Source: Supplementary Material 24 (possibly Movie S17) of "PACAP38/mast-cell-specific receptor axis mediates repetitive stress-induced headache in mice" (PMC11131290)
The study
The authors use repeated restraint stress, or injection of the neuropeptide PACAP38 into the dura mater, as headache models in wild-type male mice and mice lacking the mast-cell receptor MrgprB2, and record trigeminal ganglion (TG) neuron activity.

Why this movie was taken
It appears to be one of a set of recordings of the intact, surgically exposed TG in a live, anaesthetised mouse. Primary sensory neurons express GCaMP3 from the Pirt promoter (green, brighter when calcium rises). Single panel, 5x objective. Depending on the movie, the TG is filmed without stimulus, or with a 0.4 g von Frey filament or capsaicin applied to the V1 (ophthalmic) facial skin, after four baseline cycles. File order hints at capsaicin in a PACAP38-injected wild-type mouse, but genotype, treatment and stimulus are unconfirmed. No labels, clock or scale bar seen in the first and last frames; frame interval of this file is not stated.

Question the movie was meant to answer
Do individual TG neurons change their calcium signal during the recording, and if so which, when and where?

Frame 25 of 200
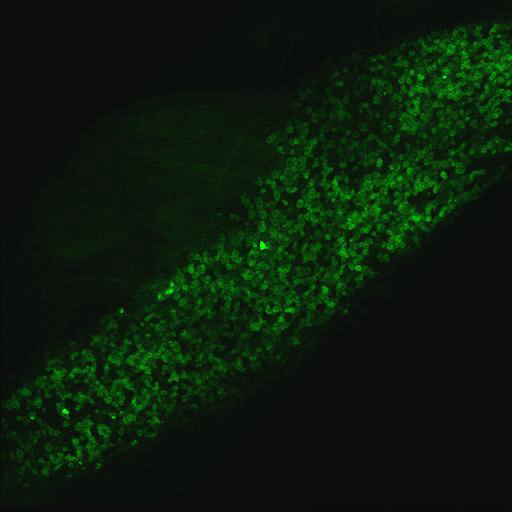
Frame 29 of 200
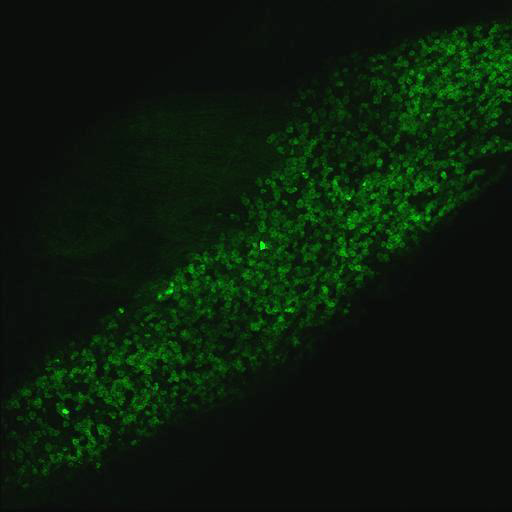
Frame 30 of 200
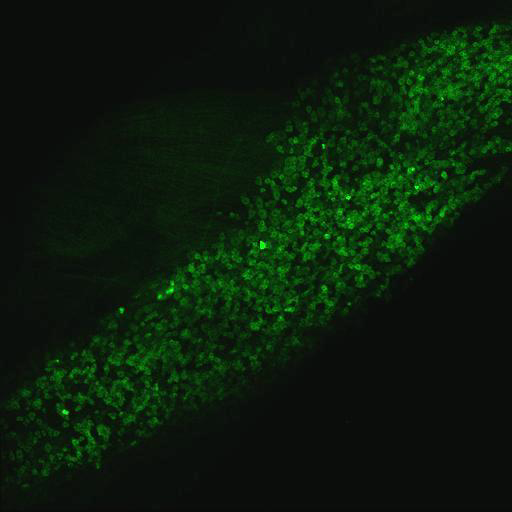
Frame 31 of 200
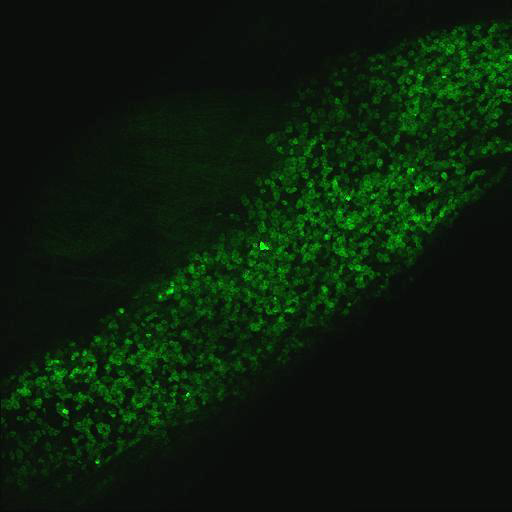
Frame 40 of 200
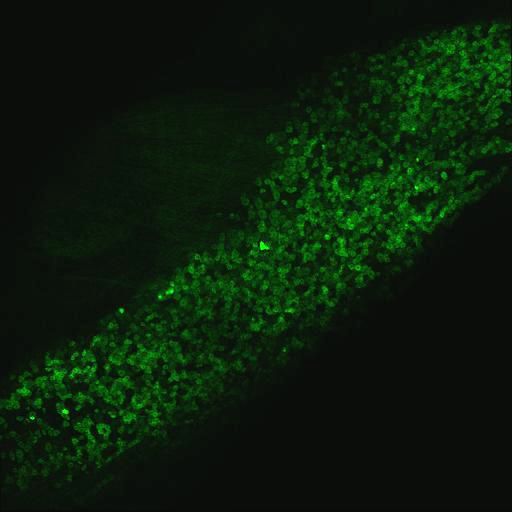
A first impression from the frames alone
One neuron fires long bursts at nearly regular intervals of about 31 to 32 frames. The notes record this cell lit at 9-20, 40-52, 72-79 and 104-111. The onsets are 31, 32 and 32 frames apart, which is much more regular than the 'irregular gaps' the notes describe. If the rhythm continued, it should fire again near 136, and the sheet shows it lit at 137 but not at 131 or 143. It is lit again at 160 and 165, slightly earlier than the rhythm predicts. A slow bursting cycle in one sensory neuron would be unusual. Possible causes (inference) are intrinsic slow burst-and-recovery, or a rhythmic peripheral input such as vasomotion or heating-pad temperature cycling acting on a thermosensitive neuron. With only four or five cycles, in a cell picked from about 100, chance regularity is possible.

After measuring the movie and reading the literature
One trigeminal neuron bursts five times, evenly spaced
One small nerve cell in a live mouse's trigeminal ganglion lit up in five bursts that started almost exactly 32 frames apart (probably about 4.7 minutes), then lost the rhythm and fell silent, so it may be a slow burst-and-rest cycle or just the most regular-looking of dozens of flickering cells.

In this recording of a live mouse's trigeminal ganglion, one small neuron near the narrow end, 1 of 41 repeatedly bursting cells, lights up in bursts that start about every 32 frames. The first reader was right for the first five. Its signal rises from about 55 to as much as 179, unclipped, while nearby tissue stays flat, and the all-frame montage shows the same spot going on and off without moving. Onsets are at 8 or 9, 40, 72, 104 and 136. The rhythm then fails: the cell fires at 159 and 165 instead of 168, and is silent at 200. Bursts mostly shorten, though the third lasts until about 93, longer than reported.

Is this a clock? The tests disagree. Judged on its best four intervals, the cell ranked first under all seven settings, with family-wise p from 0.006 to 0.079. But that score was chosen after seeing the data. A null with a recovery time gives 0.07-0.19, and using all intervals gives 0.14-0.25, with another cell usually the most regular. Permuting its own on and off periods gives 0.175 and ranks it 12th of 39, though with so few bursts that test is weak. The regularity is striking but not established.

Artefacts are unlikely: no repeated frames, only small shifts, no ten-frame scan cycle and no match to the field steps that alter other cells. Local brightness and sharpness do vary slowly, but are not significantly linked to the bursts. Cause is untested. A shared outside rhythm is not excluded: one distant cell also starts bursts at 8, 40 and 73, and a neighbour follows the target three times, but both then diverge, and no distant spot correlates above 0.49.

No other movie has a cell this even (0 of 3). Two of three contain a looser one: MOESM20 every 22-37 frames and MOESM21 every 34-42. MOESM22 and MOESM23 are pixel-identical.

The MOESM20 cell appears to be plotted, without comment, in the WT PACAP heatmap of Fig. 3d. Aligning the two by eye gives about 8.9 s per frame, so 32 frames is about 4.7 minutes and this file is probably a 30-minute stimulus-free recording (inference). I found no heatmap row matching the target cell. The text passages read do not discuss timing. Published work opened describes sporadic trigeminal activity or much faster receptor rhythms. The best reading is ordinary spontaneous bursting with slow recovery, barely ahead of chance; longer recordings with logged temperature and a nerve block are needed to claim an oscillator.

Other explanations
1. Chance: a bursting cell with a recovery time, picked as the most regular of dozens. For: failed forecasts, p 0.07-0.25 under three of the four nulls. Against: first rank for the best four intervals under all seven settings. About 42%.
2. Rhythmic outside drive (vasomotion, heating pad, anaesthesia). For: cell 413,129 also has onsets at 8, 40 and 73 among its 10, and neighbour 58,453 follows the target by 9-13 frames three times (20, 53, 81). Against: 413,129 also fires at 50, 86, 113, 124-140, 175 or 181 depending on the spot measured; 58,453 then leads (99) and continues to 193; the best distant correlation with the target is 0.49. The paper holds body temperature at 37 +/- 0.5 C on a pad. Not excluded. About 11%.
3. Movement, focus or scan cycle. For: local mean and sharpness rank 2nd and 3rd of 100 in power near this period. Against: their link to the bursts is weak (r 0.27 and 0.26, circular p 0.18 and 0.11), and the target's own halo may contaminate the local mean; local shift at most 0.5 px; background flat during bursts; field-step times shared by many cells (30, 54, 84, 109, 125, 167) do not match the onsets; no 10-frame modulation. About 2%.
4. Stimulus-locked response. The movie is probably stimulus-free (inference); treatment unconfirmed. Under 1%.

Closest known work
Nearest: PMC11131290 (source, opened): same preparation; Fig. 3d plots a near-regular spontaneous cell of about 4-5 min spacing without comment. What is left as new: one cell with tighter spacing (31-32, 32, 32, 32 frames) and long bursts, not established beyond chance.
PMC9522796 (opened, passages): spontaneous calcium activity in neonatal mouse TG ex vivo, described as sporadic and possibly cell-intrinsic, largely lost in adults. Same ganglion; differs in age and preparation, no rhythm reported in the passages read.
PMC11017743 (opened, passages): in vivo GCaMP6s of spontaneous DRG activity; abstract says lidocaine on the nerve silences it. No slow periodic cell in the passages read.
PMC10942541 (opened, passages): ongoing meningeal-afferent activity, with changes lasting about 25 min after spreading depolarization; no periodic bursting in the passages read.
PMC4591370 (opened, passages): regular firing and bursting of cold receptors with a fundamental period of 100-200 ms, over three orders of magnitude faster if frames are 8.8 s.
PMC3081829 (title and abstract only): spontaneous activity and oscillations in injured DRG neurons; a lead only.

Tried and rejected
Frame duplication or whole-field drift: none. Clipping: none. Ten-frame scan-cycle modulation: none. Local motion, sharpness and mean as the driver: slow power near this period, but no significant link to the bursts. Distant cells sharing the trace: best r 0.49; r 0.84-0.85 occurs only within about 20 px, read as scatter or compression halo. Rhythm across the population: run-permutation put 3 of 39 strong bursters below 0.05, about chance, and the target was not among them. MOESM22 as an extra replicate: identical to MOESM23. Matching this movie to a named panel or heatmap: undecided. Not run: formal phase-coupling test, hand check of every candidate spot.

